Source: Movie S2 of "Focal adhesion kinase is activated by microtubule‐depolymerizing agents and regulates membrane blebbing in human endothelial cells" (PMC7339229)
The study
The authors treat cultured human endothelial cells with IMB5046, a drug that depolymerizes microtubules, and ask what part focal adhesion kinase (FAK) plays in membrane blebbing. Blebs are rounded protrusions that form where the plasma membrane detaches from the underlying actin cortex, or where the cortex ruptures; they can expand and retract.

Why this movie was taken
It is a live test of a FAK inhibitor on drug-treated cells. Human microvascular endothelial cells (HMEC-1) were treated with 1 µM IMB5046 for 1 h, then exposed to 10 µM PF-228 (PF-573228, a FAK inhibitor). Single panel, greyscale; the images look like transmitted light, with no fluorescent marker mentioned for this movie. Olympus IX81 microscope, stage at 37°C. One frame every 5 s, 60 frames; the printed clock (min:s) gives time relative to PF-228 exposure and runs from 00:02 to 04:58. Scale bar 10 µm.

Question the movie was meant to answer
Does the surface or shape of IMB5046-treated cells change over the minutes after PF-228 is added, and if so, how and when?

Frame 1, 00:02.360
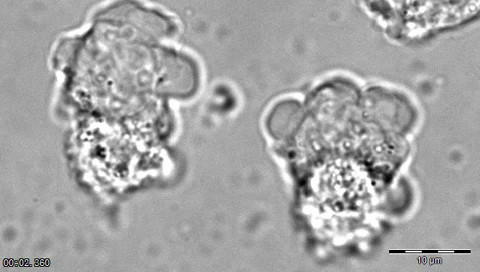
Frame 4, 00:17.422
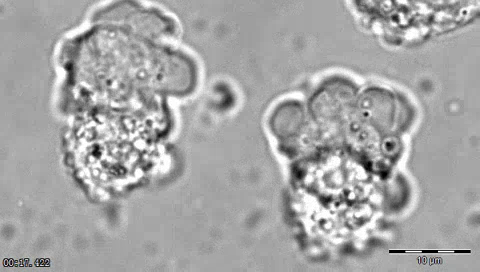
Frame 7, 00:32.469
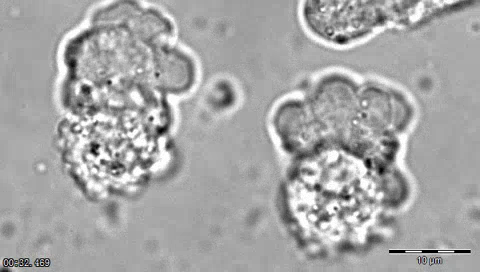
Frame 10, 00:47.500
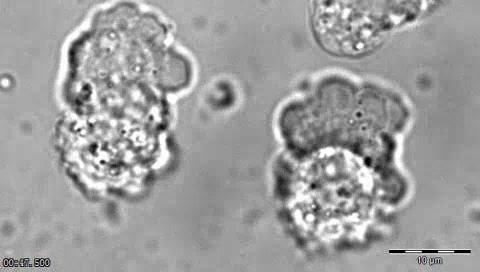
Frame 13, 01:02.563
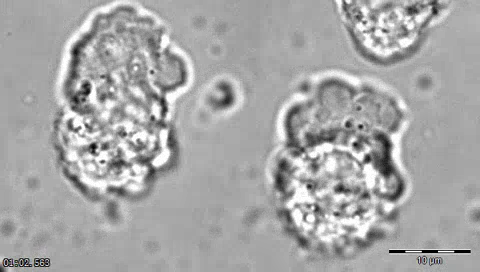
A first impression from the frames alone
The third cell's bulge swings back and forth and re-inflates every two minutes or so, resembling a shape oscillation or circus movement, while both full cells fall still. Seen: smooth domes appear at about 00:22-00:32, 02:12-02:17 and 04:48. Between them the exposed end travels several micrometres one way (00:47-01:47), back the other way (about 02:12-03:33), then reverses again (03:48-04:18). The two full cells start with one clear lobed end and one granular end, lose that asymmetry once and do not regain it in the remaining 2-3 min. Known: rounded or weakly attached cells without microtubules can show myosin-driven shape oscillations, in which a contracted cortical domain and a bulge alternate across the cell; travelling bulges (circus movements) also occur in blebbing cells. Inference: the lobed start may be one phase of a cycle and not a steady bleb cluster. PF-228 might then damp the cycle in two cells and leave the third cycling. The earlier notes treat each swing as separate drift or turning. Only about one and a half cycles are visible and most of the cell is off-field.

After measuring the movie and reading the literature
A drug-treated cell keeps swinging and re-bulging
After a drug meant to stop surface bulging, two of three blood-vessel cells lost their large bulges and became round, but the third, mostly outside the picture, pushed out three new domes in five minutes while its contents streamed back and forth; whether this is a true rhythm could not be tested.

What could not be tested comes first: no periodicity (three domes), no vehicle addition, no wider view of the third cell, no myosin marker. So rhythm, mechanism and PF-228 as cause are open.

Endothelial cells that have lost their microtubules round up and bleb. In Movie S2, 2 of 3 cells in view lose their large lobes after PF-228, losing about a third and a quarter of outlined area; their activity falls by about half, though mostly late, and cell 2 keeps small blebs. The third, clipped by the field edge, does not follow. Smooth domes balloon out at about 00:22, 02:07 and 04:48. Its granules stream right, left, right, then left, peaking at +15 and -13 px per 5 s. Two rightward peaks are about 155 s apart, the second resting on only 5-6 matched patches. Debris moves at most 2 px per frame, so this is not stage drift. Outline and contents disagree at f4-6 and f22-26, so it is not purely rigid motion either, although the two correlate at 0.52 overall.

The reader's test was the IMB5046-only movie. S1 appears to show the same field before PF-228, so it is a before-state, not an independent replicate. There the third cell also re-bulges and reverses, but irregularly. In 1 of 2 whole cells the lobe cluster travels round: cell 2, left to bottom to right to top, 315° in 170 s, visible by eye. Asymmetry is low in mid-turn and an automatic kymograph angle disagrees there, so the steadiness of the turn is uncertain. Cell 1 only gathers its blebs to one pole.

The reader's guess that the lobed start is one phase of something mobile is therefore supported in one cell. The claim that PF-228 damps a cycle is not: cell 2 had parked its lobes for about 80 s, and cell 1 had held its pole for longer, before S1 ended. PF-228 accompanied the collapse of standing lobes.

The paper reports that about 20% of cells are not blocked and shows what appears to be cell 2 still round at 15 min (Fig 2C). It does not mention swinging or travelling lobes. Myosin as driver is inferred from Table S1.

The nearest opened paper, PMC2705188, shows nocodazole-driven, Rho-dependent vigorous contractions and cites reports of cortical and shape oscillations. What is left as new is small: one travelling bleb cluster in one HMEC-1 cell and one cell that keeps re-bulging for five minutes under a FAK inhibitor. A new case of a known kind.

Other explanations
1. Independent giant blebs at random sites plus passive rolling of a loosely attached cell, no cycle. For: only three domes, unequal gaps (105, 155 s), irregular flow in S1, only a rim in view. Against: coordinated flow (79-100% of patches agree in sign, f10-18 and f24-32) and flow opposed to outline at f22-26. About 27%.

2. Third cell pushed or pulled by an off-field neighbour. Cannot be seen or excluded; new domes and counter-flow are not expected from it. About 6%.

3. Stage drift, focus or splice: excluded as the cause. Debris moves at most 2 px/frame; no repeated frames. Focus and halo sign differ between S1 and S2 but do not create granule flow. About 2%.

Compatible with any of the above, for persistence only: cell 3 is one of the roughly 20% of cells the paper says are not blocked, or PF-228 acted later on it. Apoptotic blebbing: not testable.

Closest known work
Nearest opened: PMC2705188 (passages). Nocodazole makes detached NIH3T3 and suspended DT40 cells contract vigorously, for hours in NIH3T3; blocked by C3, Y-27632 or dominant-negative RhoA. Same: repeated Rho/ROCK-dependent shape change after microtubule loss. Different: no endothelial cells, no FAK inhibitor, no bleb-front tracking in the passages read. It cites Pletjushkina 2001 (cortical oscillations in spreading cells after microtubule depolymerization) and Paluch 2005 (shape oscillations from cortical breakage); by title these are closer, but neither was read (a guessed PMC id for Paluch was unavailable).

PMC8982894 (passages): cites pulsed contraction periods of 60-200 s and describes contraction waves travelling round mouse blastomeres. Different cells; no blebs or these drugs in the passages read.

PMC2808253 (abstract only): nocodazole-treated T cells bleb with unstable polarity. PMC7303175 (abstract only): CA4P activates RhoA/ROCK/pMLC in endothelial cells.

Left as new: a travelling bleb cluster in 1 HMEC-1 cell under IMB5046, and continued re-bulging in 1 cell during 5 min of a FAK inhibitor.

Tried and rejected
- First mask leaked into cell 2 at f10-13; replaced. S1 areas at f39-49 remain corrupted by the depth cap, so S1 dome times (about f15-16, f39-41, f53-54) come from frames.
- First flow search (±12 px) saturated; repeated at ±22 px with the same reversals.
- Automatic kymograph angle disagrees with the polarity vector for cell 2 in mid-turn; not used for numbers, and reported as evidence against a smooth turn.
- Cell 1 angles late in S2 are biased by debris inside the mask; ignored. S1 masks failed after about f52.
- Correlation of granule flow with outline motion was 0.52 with the saturated search: partly rigid motion, partly not.
- Autocorrelation not attempted: under two cycles and an unknown gap between S1 and S2.
- Withdrawn from the first draft: 'full-sized domes' (size not compared) and the probability of 75%.

